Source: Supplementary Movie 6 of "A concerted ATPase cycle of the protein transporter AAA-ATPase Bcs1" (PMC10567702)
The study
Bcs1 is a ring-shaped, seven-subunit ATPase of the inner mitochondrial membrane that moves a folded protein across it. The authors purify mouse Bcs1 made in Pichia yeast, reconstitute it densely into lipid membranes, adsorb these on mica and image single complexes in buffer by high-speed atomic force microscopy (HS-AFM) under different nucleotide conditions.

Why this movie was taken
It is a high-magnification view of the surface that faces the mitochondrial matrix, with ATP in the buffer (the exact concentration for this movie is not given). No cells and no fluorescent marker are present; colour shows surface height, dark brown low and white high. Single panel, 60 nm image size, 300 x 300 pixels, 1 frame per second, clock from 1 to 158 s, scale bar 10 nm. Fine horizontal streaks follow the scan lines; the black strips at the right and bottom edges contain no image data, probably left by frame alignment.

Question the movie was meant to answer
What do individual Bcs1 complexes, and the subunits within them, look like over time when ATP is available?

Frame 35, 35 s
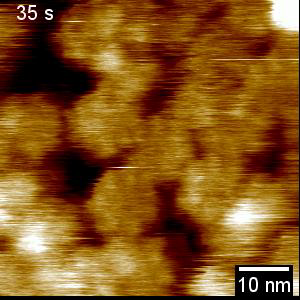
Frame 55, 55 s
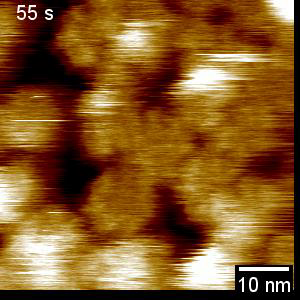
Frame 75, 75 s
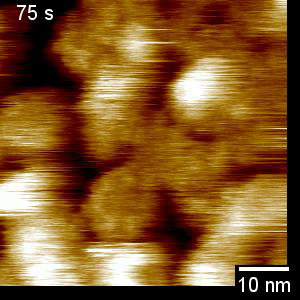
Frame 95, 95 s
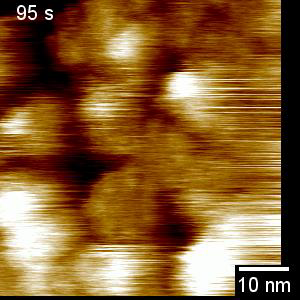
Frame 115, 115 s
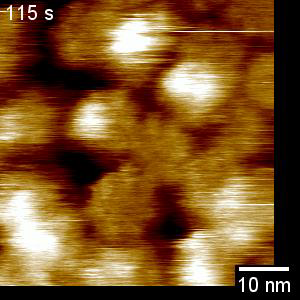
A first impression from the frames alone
The raised events look too long to leave enough missed switches to explain the low switch rate. Five switches in 158 s is about two a minute, against roughly six rounds a minute if all seven subunits fire together at the published solution rate (about 42 ATP per heptamer per minute). The tip covers this ring for only about a fifth of each one-second scan. If most raised states were far shorter than that crossing, many partial, cut-off slices should appear on the ring. Instead, three events raise the whole face within one scan and two span two scans, with cut edges only at 30-31 s. Typical raised dwells are therefore probably several tenths of a second to about a second, so some events are missed, but perhaps not two-thirds of them. The ring may be slower here (surface, packing, ATP level, no substrate), or some ATP may be hydrolysed without a visible switch. Five events is a small sample.

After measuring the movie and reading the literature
One ring's low switch rate is weak evidence
One Bcs1 ring shows only five to seven raised events in 158 s, and once the time when the scanning tip is elsewhere is allowed for, its true rate of about three to four switches a minute is too uncertain to say that it differs from the six a minute expected from test-tube assays; the paper itself measured about ten a minute.

Two tests that would settle this could not be run from the files: the ATPase rate of these membranes in imaging buffer, and fast line scans on this ring.

Bcs1 rings alternate between a flat, ATP-bound form and a raised form without ATP. The first reader saw one ring rise five times in 158 s and argued that missed switches may not explain so low a count.

The observation holds. The ring is wholly raised at frames 17, 18, 83, 90 and 134 and cut at 30 and 31. A faint slice at 153 was overlooked. Depending on scan direction, which is unsettled, there are 5 to 7 events.

A two-state fit that includes the time the tip is elsewhere gives 3 to 4 cycles a minute and raised dwells of 0.6-0.8 s, each uncertain by more than twofold. The reader's dwell estimate is therefore right. Six rounds a minute with 0.32 s dwells would still show five or fewer events in 30% of rings, with 57% of switches missed; with 0.5 s dwells this falls to 12% and 46%. So the shortfall is neither shown nor excluded. A slow ring at 2 a minute fits about equally well, and the fit itself tends to read rates too low in its positive control.

In other movies, 4 of 4 fitted rings in Movie 5 cycle below 6 a minute, but 5 of 6 in Movie 7 cycle above it. A slowing common to all rings is thus not supported. ATPgammaS membranes rise less; the apo control failed.

The source paper already holds the main measurement. Line scans give raised dwells of about 0.32 s at 5 uM ATP or more and 1.06 s at 1 uM, flat dwells near 5.6 s and up to 0.17 cycles a second, about ten a minute, compared with 0.7 ATP/s per ring in bulk. This ring does look slow beside that (p about 0.02-0.12, inference), but it is one ring chosen for clarity. The figure of 42 ATP a minute comes from 37 C and 4 mM ATP, so it is not a matched yardstick. The ATP level of each movie is not given.

One lead remains. In Movie 5, 1 of 4 rings stays raised about 1.7 s against 0.3-0.8 s in the other three (p 0.002). It was noticed after looking, its kinetics changed between halves, and the 6 Movie 7 rings show no such spread.

Verdict: real pattern, weak inference, kinetics already published.

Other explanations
1. This ring is truly slow (2-3/min): about 30%. For: fits as well as the best explanation; all 4 fitted Movie 5 rings are also under 6/min; an adjacent flat region shows no fully raised frame in 158 s, though it has two short raised bands (frames 37, 63) and is not clearly a ring. Against: one ring, 5-7 events; 5 of 6 Movie 7 rings reach 6.3-14/min.
2. Membrane or imaging slows every ring: about 5%. For: 4 of 4 Movie 5 rings under 6/min. Against: Movie 7 pooled 8.7/min; published line scans 0.17/s, about 10/min.
3. ATP hydrolysed without a visible switch: under 5%, untested per ring. Against: the paper's switch rate times seven, 1.2 ATP/s, exceeds bulk 0.7 ATP/s.
4. Many hidden excursions under 0.2 s: under 5%. Against: published dwells fit one exponential; cut slices are the minority (15-18 partial against 62 full frames in Movie 7). For: in Movie 5 the lenient threshold gives 35 partial against 69 full, and ring '7b' fits a 0.27 s dwell.
5. Tip artefact: under 5%. Raises are ring-shaped and limited to one ring while neighbours on the same lines stay flat.
(The first two overlap with the best explanation, so the figures need not sum to 100.)

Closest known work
Nearest: PMC10567702 (source, opened): line-scan dwell times and turnover for the same protein in the same kind of membrane. Same quantity. Left as new: only a blind-time estimate for individual rings in the imaging movies, with wide limits.
PMC11143374 (opened, passages): about 42 ATP/heptamer/min for mouse Bcs1, up to about 50% more with substrate; assayed at 37 C with 4 mM ATP, so not a matched reference for imaging at micromolar ATP. No single-ring kinetics in the passages read.
PMC12219900 (opened, passages): yeast Bcs1 structures with Rieske protein and an ATPase assay; cites the HS-AFM study.
PMC8664958 (abstract opening only, not opened): single-molecule HS-AFM kinetics of bacteriorhodopsin; related method.
PMC7592071 (abstract opening only, not opened): correcting within-frame time differences in HS-AFM; same scan-timing issue.

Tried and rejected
Whole-ring mean grey level: swamped by bright material below. Counting slice edges as an unbiased rate: threshold-sensitive (0.046 to 0.116/s for this ring), so replaced by the likelihood fit. Positive control for the fit, one simulation of six rings each: 5.6/0.32 s came back 7.8/0.35 s and 29/1.0 s came back 39/0.87 s; both low dwells were about 35-40% too long, so fitted rates may be too low by a similar factor. Scan direction by space-time correlation: inconclusive for this movie. Flat neighbour in Movie 6 at its own tiny amplitude: noise only. Apo Movie 2 control failed: 4.1% of pixel-frames above threshold 90, more than the 2.1% in ATP Movie 7, from drift and bright debris. ATPgammaS Movie 4: 0.44% raised, but also 0.21% lowered against 0.03% in Movie 7, so part of it is noise. Not run: Movie 5 heterogeneity without its odd ring; repeated simulations for bias. First registration run failed. Label note: '5x' in checks is Supplementary Movie 7, '7x' is Movie 5.

